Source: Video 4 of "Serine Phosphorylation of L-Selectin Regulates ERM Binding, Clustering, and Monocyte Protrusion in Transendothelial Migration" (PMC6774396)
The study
The authors perfuse human monocyte-like THP-1 cells over a monolayer of human umbilical vein endothelial cells (HUVEC) activated overnight with TNF-α. The THP-1 cells carry GFP-tagged L-selectin, either wild-type or with serines in its cytoplasmic tail changed to alanine (S364A, S367A or both). The authors ask how these serines affect cell behaviour during transendothelial migration, the crossing of the endothelial layer.

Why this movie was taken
It is one of three example recordings accompanying the scoring of protrusions in THP-1 cells during transendothelial migration. Which L-selectin form this cell carries is not stated. Two panels show the same field: left, the green channel, presumably the GFP of the THP-1 cells; right, a greyscale transmitted-light view that includes the endothelial monolayer. Methods: flow at 1.5 dyn/cm², cells injected for 6 min and then medium alone, stills every 10 s through a 10× objective, about 25 min analysed. A clock is printed in red on each panel. The white scale bar has no stated length.

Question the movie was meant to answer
Does a THP-1 cell on the endothelium form protrusions under flow, and if so how many, when and where?

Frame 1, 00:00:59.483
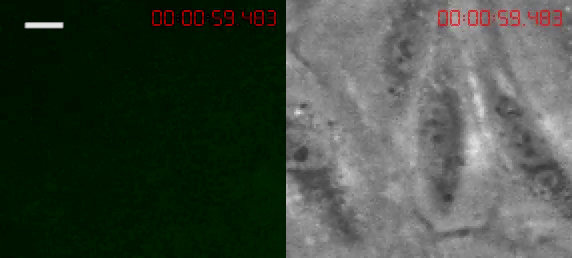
The endothelium is waiting for its first monocyte: no THP-1 cell has settled on this patch, since the GFP channel, which should report tagged L-selectin, holds only diffuse background. The HUVEC monolayer is already in place. Its cells are elongated, with thick, granular central regions that probably contain the nuclei, separated by thinner cytoplasm; a fine angular line beyond one end of the central cell is probably a cell border. The elongation fits overnight TNF-α treatment, though there is no untreated layer to compare.

In other work, TNF-α makes endothelial cells display E-selectin, VCAM-1 and ICAM-1 along with chemokines. Selectin bonds slow monocytes against the flow, then activated integrins hold them firmly so they can spread, crawl and push actin-rich protrusions through or between endothelial cells. L-selectin sits on microvilli and helps with capture, but its short cytoplasmic tail also binds calmodulin and ezrin/moesin, linking it to the cortical actin. Phosphorylation of S364 and S367 may tune those contacts, and alanine blocks it at the substituted site.

The experiment therefore asks whether these serines shape protrusion during crossing. Here the first step, capture, has yet to happen in this field; if the clock began with perfusion, cells are still being injected.

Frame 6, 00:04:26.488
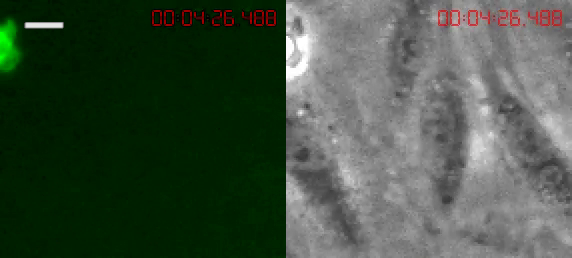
A THP-1 cell has been captured: absent at 2:58, it is in view by 3:57 and still held against the flow at 4:26, which suggests firm adhesion rather than rolling. In the last 30 s its GFP outline has gone from a smooth mound to an uneven, lobed edge, probably as cortical actin starts to push the membrane out. Its strong phase halo indicates a thick cell still mostly above the endothelium, so these lobes are not yet evidence of crossing, and the field edge hides its other side.

Capture is selective. The streaks at 2:28, and probably 2:58, fit cells swept past during exposure without arresting. They run across the HUVEC long axes, so flow did not align this layer.

The angular line below the central HUVEC shifts and fades over these minutes, so it may be a moving membrane ruffle or lamella edge rather than the stable border I suggested.

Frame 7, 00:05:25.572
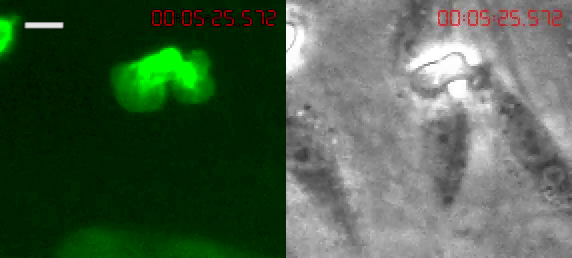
A second THP-1 cell has been captured and is already spreading: this area was empty at 4:26, so within 59 s the cell arrived, resisted the flow and pushed out broad protrusions. Its thick body is still phase-bright and rich in GFP, so it stands above the endothelium, while two rounded lobes at opposite ends, plus a smaller one, are dimmer in GFP and phase-dark or grey with a defined edge, as expected of thin, flattened membrane. Integrin adhesion and actin polymerisation probably drive them. The lower GFP probably reflects thinness, not loss of L-selectin.

The cell sits at the tip of the central HUVEC, near its neighbours and perhaps over a junction. The phase-dark lobes may be sliding beneath the endothelium, though spreading on top is possible. One continuous bright body favours a single multi-lobed cell over two touching cells.

The first cell stays attached, its visible edge now smoother. A blurred GFP glow elsewhere, without a settled cell in phase, is probably another cell passing.

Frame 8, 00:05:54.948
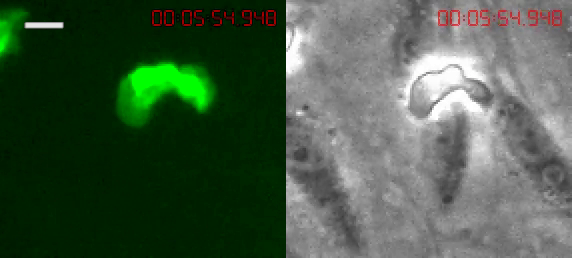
The second THP-1 cell is crawling and remodelling its protrusions, not yet clearly crossing. In 29 s its rear edge and both lobes moved toward the thick region of the central HUVEC, which stayed put. If the earlier streaks mark the flow, this movement is roughly across it, favouring active crawling over being dragged.

The broad lobes have narrowed into two arms around a concave leading side, making the cell a crescent, and the smaller lobe has shrunk. One arm is still dim in GFP and presumably thin; the other is now brighter, probably because cell body has flowed into it or the lobe has contracted. Actin growth at the arms with myosin contraction elsewhere could produce this, perhaps as the cell probes for a route.

A bright halo now surrounds the whole outline, arms included, so my suggestion that the lobes were beneath the endothelium is weakened.

The first cell has become irregular again, with a dim extension. The blurred glow is gone, as expected of a passing cell.

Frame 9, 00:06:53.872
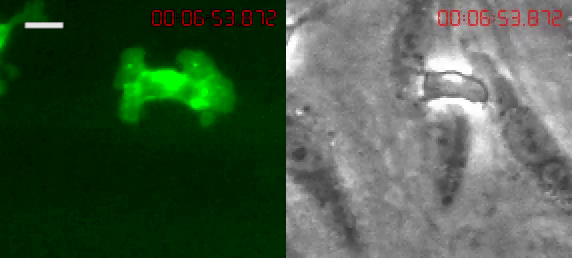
The second THP-1 cell has probably begun crossing, with protrusions spreading from both ends while its body stays on top. In 59 s the crescent has become a bridge between two fans of about five dim GFP lobes: two at one end and roughly three, partly merged, at the other. In phase, only the bridge keeps a strong halo. The lobes lie beyond its outline and largely lack one, and a grey flap beside the neighbouring HUVEC may be part of one fan. Thin membrane beneath the endothelium would look like this, so I now favour the subendothelial reading I downgraded last time, though very flat spreading on top remains possible.

Actin polymerisation probably drives these lobes at several sites at once, with no single front yet dominant. Their even, weak GFP suggests that tagged L-selectin extends into them; the few bright spots could be clusters or vesicles.

The first cell is also flattening: its halo has shrunk, and its visible GFP has thinned into dim extensions.

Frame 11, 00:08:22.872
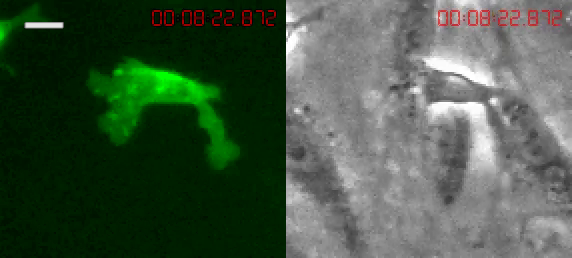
The second THP-1 cell is flattening its body and feeding material into protrusions that compete at its two ends. The body has become less phase-bright and its GFP is no longer concentrated there, as expected of a cell that spreads, but its strong halo shows that it still stands above the endothelium.

One fan has broadened outward into several lobes with more GFP spots, perhaps vesicles or L-selectin clusters. Its edges have no halo, so it is the part most likely to lie beneath the endothelium, although very thin membrane on top is not excluded. The other fan has been rebuilt: the lobe farthest from the central HUVEC withdrew, while a small one, already lengthening by 7:23, grew into a blunt-tipped arm about as long as the body. This arm runs along the neighbouring HUVEC, perhaps guided by its border. Selective actin growth with contraction elsewhere would explain this, but protrusion at both ends persists, with no clear winner.

The grey flap disappeared along with the withdrawn lobe, supporting its being THP-1 membrane. The first cell stays attached, with only small changes in its extensions.

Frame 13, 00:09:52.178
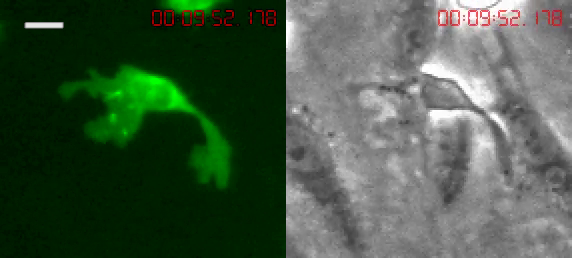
The second THP-1 cell is being stretched between two sets of competing protrusions, with its body on top and its broader fan probably already beneath the endothelium. The body's halo stops abruptly where body meets fan, while the GFP continues past it. That straight boundary has barely moved since 8:22 and lines up with a fine dark line along the central HUVEC, so membrane is probably passing down through an endothelial border here, though no junction is labelled. In T cells, a lasting phase ring marks a body still on top while its pseudopods are already inserted underneath [PMC3777879]. A round, GFP-poor area inside the body is probably the nucleus, which often crosses late in other leukocytes.

The arm beside the neighbouring HUVEC keeps growing while its neck thins, as expected under tension. Its tip was a single paddle at 8:52 and has since split into about three lobes, probably as actin growth broke up into separate sites. The short stub near its base withdrew. The neck is phase-dark with a bright edge, so part of this arm may lie on top. In the fan, one lobe became a slender arm reaching away from the body.

A third THP-1 cell, halo-bright and therefore thick, is now at the field edge. The first has almost left view.

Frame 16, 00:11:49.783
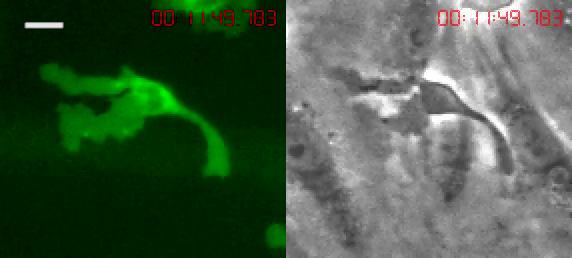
The second THP-1 cell is becoming polarised: the fan side now dominates, while the opposite arm looks more like a tail. Between 10:21 and 11:20 the arm beside the neighbouring HUVEC lost its lobes and became a smooth, thicker strand, its outer part shrinking by roughly a quarter, as if actin growth there had stopped and the membrane was drawn in. Over the same minute the fan gained about 30% in area: its broad arm surged outward and the cleft between it and the slender arm deepened. Local Rac-type actin growth on one side and Rho-driven contraction on the other could produce this, though neither is labelled.

The broad arm has darkened in phase near the body, as the slender arm already had, probably because more cytoplasm has entered it. Both arms still run out from the fixed edge where the body's halo stops, which supports entry beneath the endothelium there. The bright patch lies only in the cleft and could be local halo, so some doubt remains. The body keeps its halo and the probable nucleus has barely moved, so crossing is incomplete. Most bright GFP spots faded, though one near the broad arm's base persists.

The third cell now extends dim, lobed membrane, and another GFP-positive cell has appeared at the edge.

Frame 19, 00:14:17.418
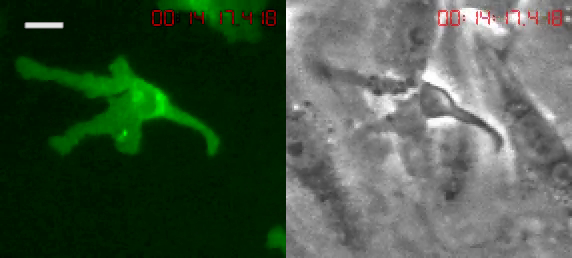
The second THP-1 cell is now pulling in its tail while opening new fronts on the opposite side, which supports the polarity I proposed. The tail shortens steadily and its broad end narrows, as expected of actomyosin contraction with gradual loss of adhesion; it keeps a strong halo, so much of it probably lies above the endothelium. The fan's total area hardly changes meanwhile, so the front is redistributing membrane rather than expanding.

The leading side has still not settled on one direction. The arm farther from the central HUVEC's thick region extended and slimmed by 13:18, then held. The broad arm narrowed, and a lobe grew at its base. A small bump beside the body expanded by 12:48, held its size, then partly withdrew by 14:17. The new basal lobe is clear in GFP but nearly invisible in phase, which fits flat membrane beneath the endothelium.

The probable nucleus has hardly moved, and the body keeps its halo, so crossing remains incomplete. GFP is brightest on the nucleus's tail side, perhaps in crowded cytoplasm or internal membranes, with a smaller rounded patch on its leading side. A spot near the new basal lobe brightened, possibly vesicles or clustered L-selectin.

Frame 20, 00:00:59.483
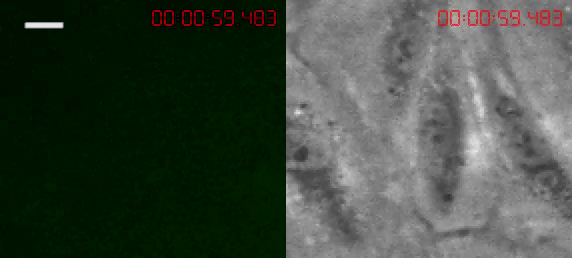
The clock has returned to 0:59, before any THP-1 cell was captured, so the empty endothelium is the starting state again. It does not mean that the second THP-1 cell detached, finished crossing or lost its L-selectin-GFP. The last state seen is therefore 14:17, with the tail shortening, several protrusions extended and the body still halo-bright: a cell caught partway, its body still on top.

As a baseline, this patch has almost no GFP, confirming that the later arms and lobes belong to the THP-1 cell rather than to endothelial autofluorescence. It also shows how far the monolayer moved. By 14:17 the HUVECs around the THP-1 cell had shifted in different directions by about a quarter to nearly half of the scale bar, while those on the far side of the field moved little. The layer stayed intact but was not static. Some of the shift preceded the second cell's arrival, so HUVEC motility and pushing by the THP-1 cell could both contribute.

The body came to rest at one end of the central HUVEC's thick region, with its fan side on a fine dark line, which makes a border position likely though unproven. The angular line is clear here but not at 14:17, supporting a ruffle or mobile edge.

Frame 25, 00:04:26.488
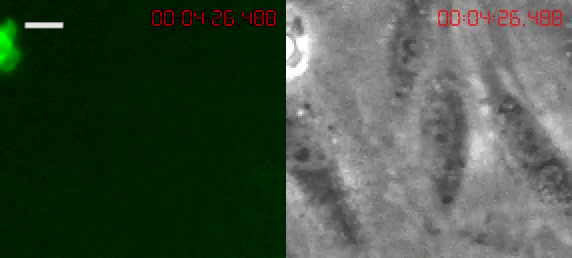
This is the same capture again, because the clock repeats the earlier interval. The first THP-1 cell's arrest between 2:58 and 3:57, and its change from a smooth to a lobed GFP edge by 4:26, are therefore not a second independent event.

The replay adds detail about the endothelium. The angular ruffle or lamella edge is already shifting and breaking up by 2:28, and has almost gone by 3:57. This begins before any THP-1 cell settles and far from the capture site, so contact with that cell did not trigger it; the HUVECs are probably remodelling their own actin-rich edges.

The first cell arrests beside a fine dark line in the monolayer, visible early on and again at 3:57. It could be a cell border, but a second mobile ruffle is equally possible. The bright streak at 2:28 leaves no GFP trace, whereas the passing cell at 5:25 glowed in GFP without a streak in phase. The two channels are therefore probably exposed in turn, so a cell carried past by the flow is caught in only one of them; the missing GFP does not mean that it lacked L-selectin.

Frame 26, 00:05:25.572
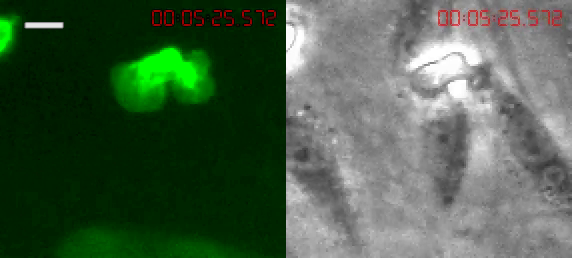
The clock again repeats an earlier interval, so this is the same arrest and spreading of the second THP-1 cell, not a new capture. Its site is empty at 4:26. By 5:25 it has two broad protrusions and a smaller one, while its GFP-rich, phase-bright body is still thick, so protrusion begins well before the body flattens.

The larger GFP lobe reaches beyond the outline seen in phase. Very thin membrane, spread on or beneath the endothelium, would do this, although blur or a delay between channels could contribute. The bright phase patch between the lobes matches a GFP-poor notch, so it is probably halo rather than a second cell body.

I placed this cell at the central HUVEC's tip, but its GFP lobes overlap where that HUVEC's thick end lay at 4:26. The HUVEC's apparent shortening is therefore probably masking by the THP-1 cell and its halo, and a junctional site is less certain.

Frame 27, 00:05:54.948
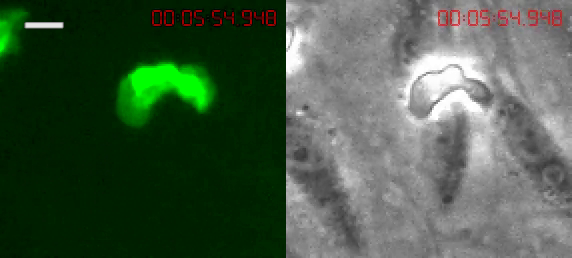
This is the same interval as before, not a second bout of crawling: after its first broad spreading, the second THP-1 cell gathers itself into a compact crescent and advances. Much of the thin membrane around its arms is lost. In the arm nearer the neighbouring HUVEC, bright GFP moves forward farther than the arm's outer limit, which favours thicker cytoplasm flowing into an existing lobe over growth of a new one. Actomyosin contraction at the rear could drive that flow. The other arm keeps a dim GFP margin beyond its phase outline, though narrower than at 5:25, so some very flat membrane probably remains.

The central HUVEC's thick end now shows within the concavity, supporting my view that it was masked rather than shortened. The arms therefore straddle this end, perhaps because the raised, probably nuclear region is harder to crawl over. The continuous halo still argues against the body having crossed.

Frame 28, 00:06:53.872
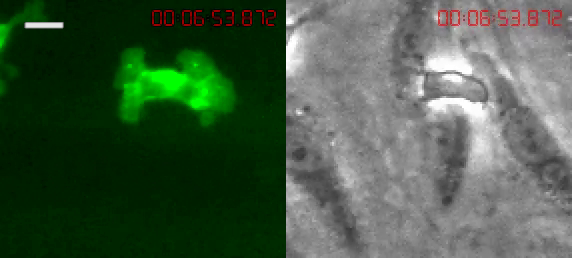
This is the same interval again, not a second round of spreading. The second THP-1 cell nearly stops advancing and invests in sideways protrusion: its concave side barely moves, while lobes now extend both ahead and back past its rear edge. The polarity seen at 5:54 has therefore largely broken down, probably because actin growth has started at several new sites.

The body is already flattening, earlier than I placed it at 8:22. Its interior turns from phase-bright to grey, and its saturated GFP shrinks to a patch near the rear, as expected if cytoplasm and membrane are being fed into the fans.

Endothelial granules remain visible where one fan overlaps a HUVEC, and the grey flap matches part of the other fan. Both fans must therefore be very thin. This fits a subendothelial position but does not prove it, because flat membrane on top could look similar. The sharply outlined, haloed bridge shows that the body has not crossed.

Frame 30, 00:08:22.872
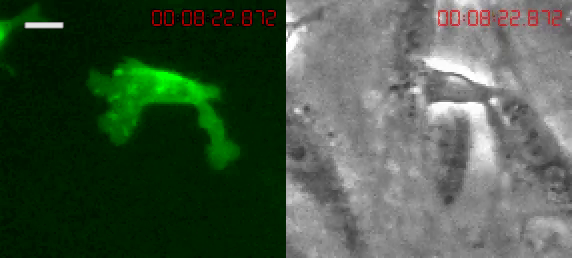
This is the same interval replayed, not a second rebuilding of the fans. The second THP-1 cell is turning from a many-lobed spreader into a cell stretched between a few attachments. The lobe that becomes the long arm lengthens in both steps of the 89 s, at similar speed and slightly faster after 7:23, which suggests sustained actin growth rather than one burst. Its neighbour farthest from the central HUVEC is already shrinking by 7:23 and gone by 8:22, while the outward lobe is reduced to a stub. One front probably survives as the others lose adhesion or are contracted away.

The body's edges become nearly straight between the two ends, as expected under tension. Its interior greys and its strongest GFP shrinks in both steps, at 7:23 and again at 8:22, so flattening is progressive through the interval and accompanies the growth of the lobes at both ends. The persistent halo means the body has not crossed, while the level of the long arm remains uncertain.

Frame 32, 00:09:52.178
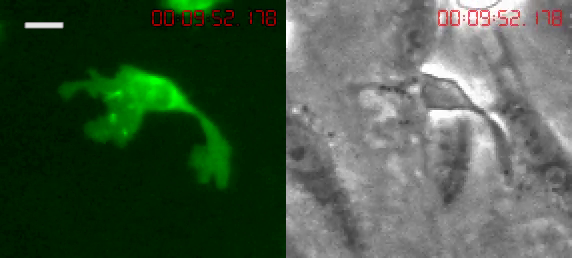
This is the same interval again, not a second stretching. The second THP-1 cell is turning from a broad bridge into a tapered, asymmetric cell. The stub at the base of the long arm is nearly gone by 8:52, and by 9:52 the body narrows smoothly into a thin neck, probably as its membrane is drawn in under tension.

The long arm appears to have a thicker core, dark in phase well toward its tip, while the side lobes show in GFP but hardly in phase. Thin lobes may therefore probe from a sturdier, partly raised strand.

Opposite, the fan's slender arm is already phase-dark and the cleft beside it has opened. Most of the body's edge carries halo but only about a tenth of the fan's edge does, which fits a body on top joined to a fan beneath. GFP gathers between the probable nucleus and the neck from 8:52. The haloed body has still not crossed.

The first cell's GFP shrinks in stages, favouring crawling away over abrupt detachment.

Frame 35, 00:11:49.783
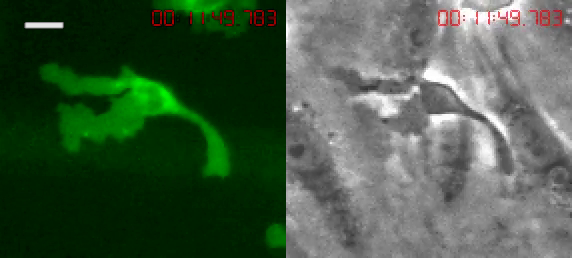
This is the same interval again, not a second polarisation, and the replay shows that the second THP-1 cell's two sides switch behaviour within about the same minute. Until 10:21 both are still exploring: the far arm keeps its lobes, while the fan's slender arm drops a side spur and the broad arm forks. By 11:20 the broad arm has surged outward and the far arm has become a smooth strand that is already shorter, so tail retraction starts here. The broad arm then stalls and grows a blunt side lobe, while the slender arm keeps advancing. Contraction of the far arm may help push cytoplasm forward as actin growth widens the front. The body's phase interior and GFP change little during the surge itself and darken or dim mainly in the next 29 s, so any emptying of the body follows the switch rather than accompanying it.

One GFP spot near the broad arm's base has held almost the same place since about 8:22 as membrane spreads past it, so not all spots are transient; it may be an anchored cluster. The persistent body halo still argues against completed crossing.

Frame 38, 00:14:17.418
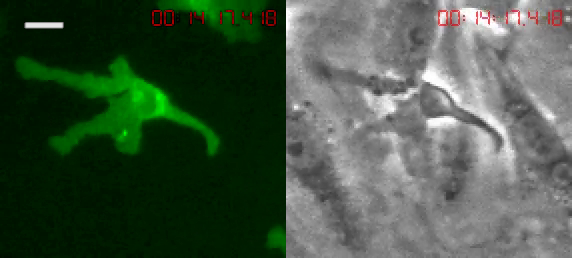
This is the same interval again, not a second retraction. The second THP-1 cell has a steadily retracting tail but an undecided front, where protrusions seem to grow in turn. By 12:48 the broad arm narrows as the bump beside the body expands; the bump then shrinks between 13:18 and 14:17 while the basal lobe grows most clearly. Limited actin or membrane passed between sites could explain this, though the link is only a correlation in timing.

The GFP spot holds its place while the basal lobe extends past it, supporting an anchored cluster or vesicle; it brightens from 13:18. A second, rounder GFP patch lies on the leading side of the probable nucleus, perhaps Golgi or endosomes.

The body's phase interior pales from 13:18 as the body narrows, so it may be rounding up, which gives no sign of progress in crossing. Its GFP does not rise, so a filling of the body with returning tail material is not shown. The edge where the body's halo stops stays almost fixed even as the tail is pulled in, as expected if the cell is held at an entry point. A bright line without GFP remains beyond the retreating tail, either an endothelial edge or a very thin retraction fibre.

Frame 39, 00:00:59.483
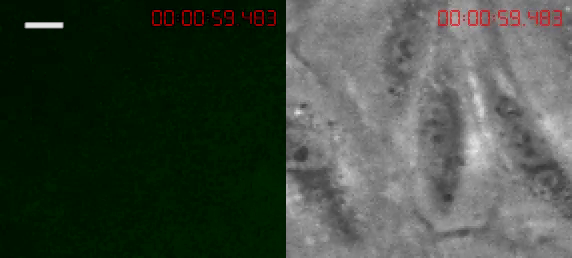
The system is back at its pre-capture state, as the clock restarts at 0:59, so the second THP-1 cell has not detached or finished crossing. Its last observed state remains 14:17, with tail retracting, front undecided and body still haloed.

This baseline helps interpret two later features. The area where the GFP spot will hold its place has no matching signal here, so the spot is not pre-existing endothelial autofluorescence; an anchored L-selectin cluster or vesicle in the THP-1 cell remains more likely. The bright line beyond the retreating tail at 14:17 has no counterpart in exactly that place either. A bright band does lie between the central and neighbouring HUVECs, closer to the central cell, but the neighbouring HUVEC had shifted by about a third of the scale bar by 14:17. An endothelial edge that moved is therefore as plausible as a fine retraction fibre, and a mobile layer cannot settle it by position alone.

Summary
TNF-α-activated endothelium captures monocyte-like THP-1 cells from flow; in other work, selectins slow them before integrins hold them. This patch was empty at 0:59. One THP-1 cell arrested between 2:58 and 3:57, and a second, followed here, between 4:26 and 5:25. By 5:25 the second had two broad lobes and a smaller one. It drew into a crawling crescent at 5:54, then fanned out from both ends by 6:53 as its body flattened. By 8:22 a long arm opposed a broad fan. From then on the body's halo stopped at a nearly fixed edge in line with a fine dark line along the central HUVEC, while GFP-bearing arms continued beyond it without halo: probably the entry point, with the fan beneath the endothelium and the body on top. Between 10:21 and 11:20 the fan surged while the opposite arm became a smooth tail, which retracted through 14:17 as the front kept switching lobes. Actin growth and myosin contraction probably drove this, though neither is labelled. The body stayed haloed, so crossing was not seen to finish. The clock then restarts: the movie replays these events, and the cell did not detach.

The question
Largely answered for this cell. A THP-1 cell forms multiple protrusions under flow, within 59 s of last seeing its site empty: three at 5:25, two arms at 5:54, about five lobes at 6:53, a multi-lobed fan opposite a long arm at 8:22, two leading arms and a tail at 11:49, and about four leading protrusions besides the tail at 13:18 and 14:17. Fused lobes make exact counts uncertain. They arise mainly from opposite ends of the body, around the central HUVEC's thick region and beside its neighbour. The fan is probably subendothelial: its edges almost lack the halo that most of the body's edge keeps, and in T cells a lasting phase ring marks a body still on top while pseudopods are inserted underneath [PMC3777879]. The tail is partly haloed and probably lies largely on top. The two companion recordings, described as showing one and two protrusions, also show dim, halo-free GFP lobes around a haloed body, and their lobe number changes with time too, so a count depends on when it is made. In other work, blocking L-selectin shedding gives primary monocytes excessive protrusions and lost polarity, and changing S364 to alanine reduces phorbol-ester-induced shedding [PMC6527602]; this undecided front would fit that, but the L-selectin form is unstated, so the serines' role cannot be judged.

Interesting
First, the fan gained about 30% in area as the opposite arm smoothed and shortened, within about a minute (10:21–11:20). Tension or limited actin and membrane may couple the two sides. The timing is fairly clear, the cause uncertain. Faster imaging of F-actin and myosin reporters, with ROCK or Arp2/3 inhibition, would test this.

Second, one GFP spot stayed almost in place from about 8:22 to 14:17 while membrane spread past it and nearby HUVECs shifted. It could be an L-selectin cluster anchored through ezrin/moesin, or a vesicle; my confidence is low to moderate. If the GFP sits on the cytoplasmic tail it would remain after the outer part is shed, so the spot does not show intact receptor. Surface-only L-selectin antibody, TIRF imaging and tail mutants could distinguish these.

Third, the cell extended a large halo-free fan past one fixed edge while its body and probable nucleus stayed put for about six minutes. Passing the nucleus through the opening may be the slow step, as in myosin-IIA-deficient T cells that push protrusions through but stall with the nucleus [PMC3777879]. The fixed edge is clear, the junction only inferred. Confocal z-stacks with labelled VE-cadherin, endothelial membrane and nuclei would show it.

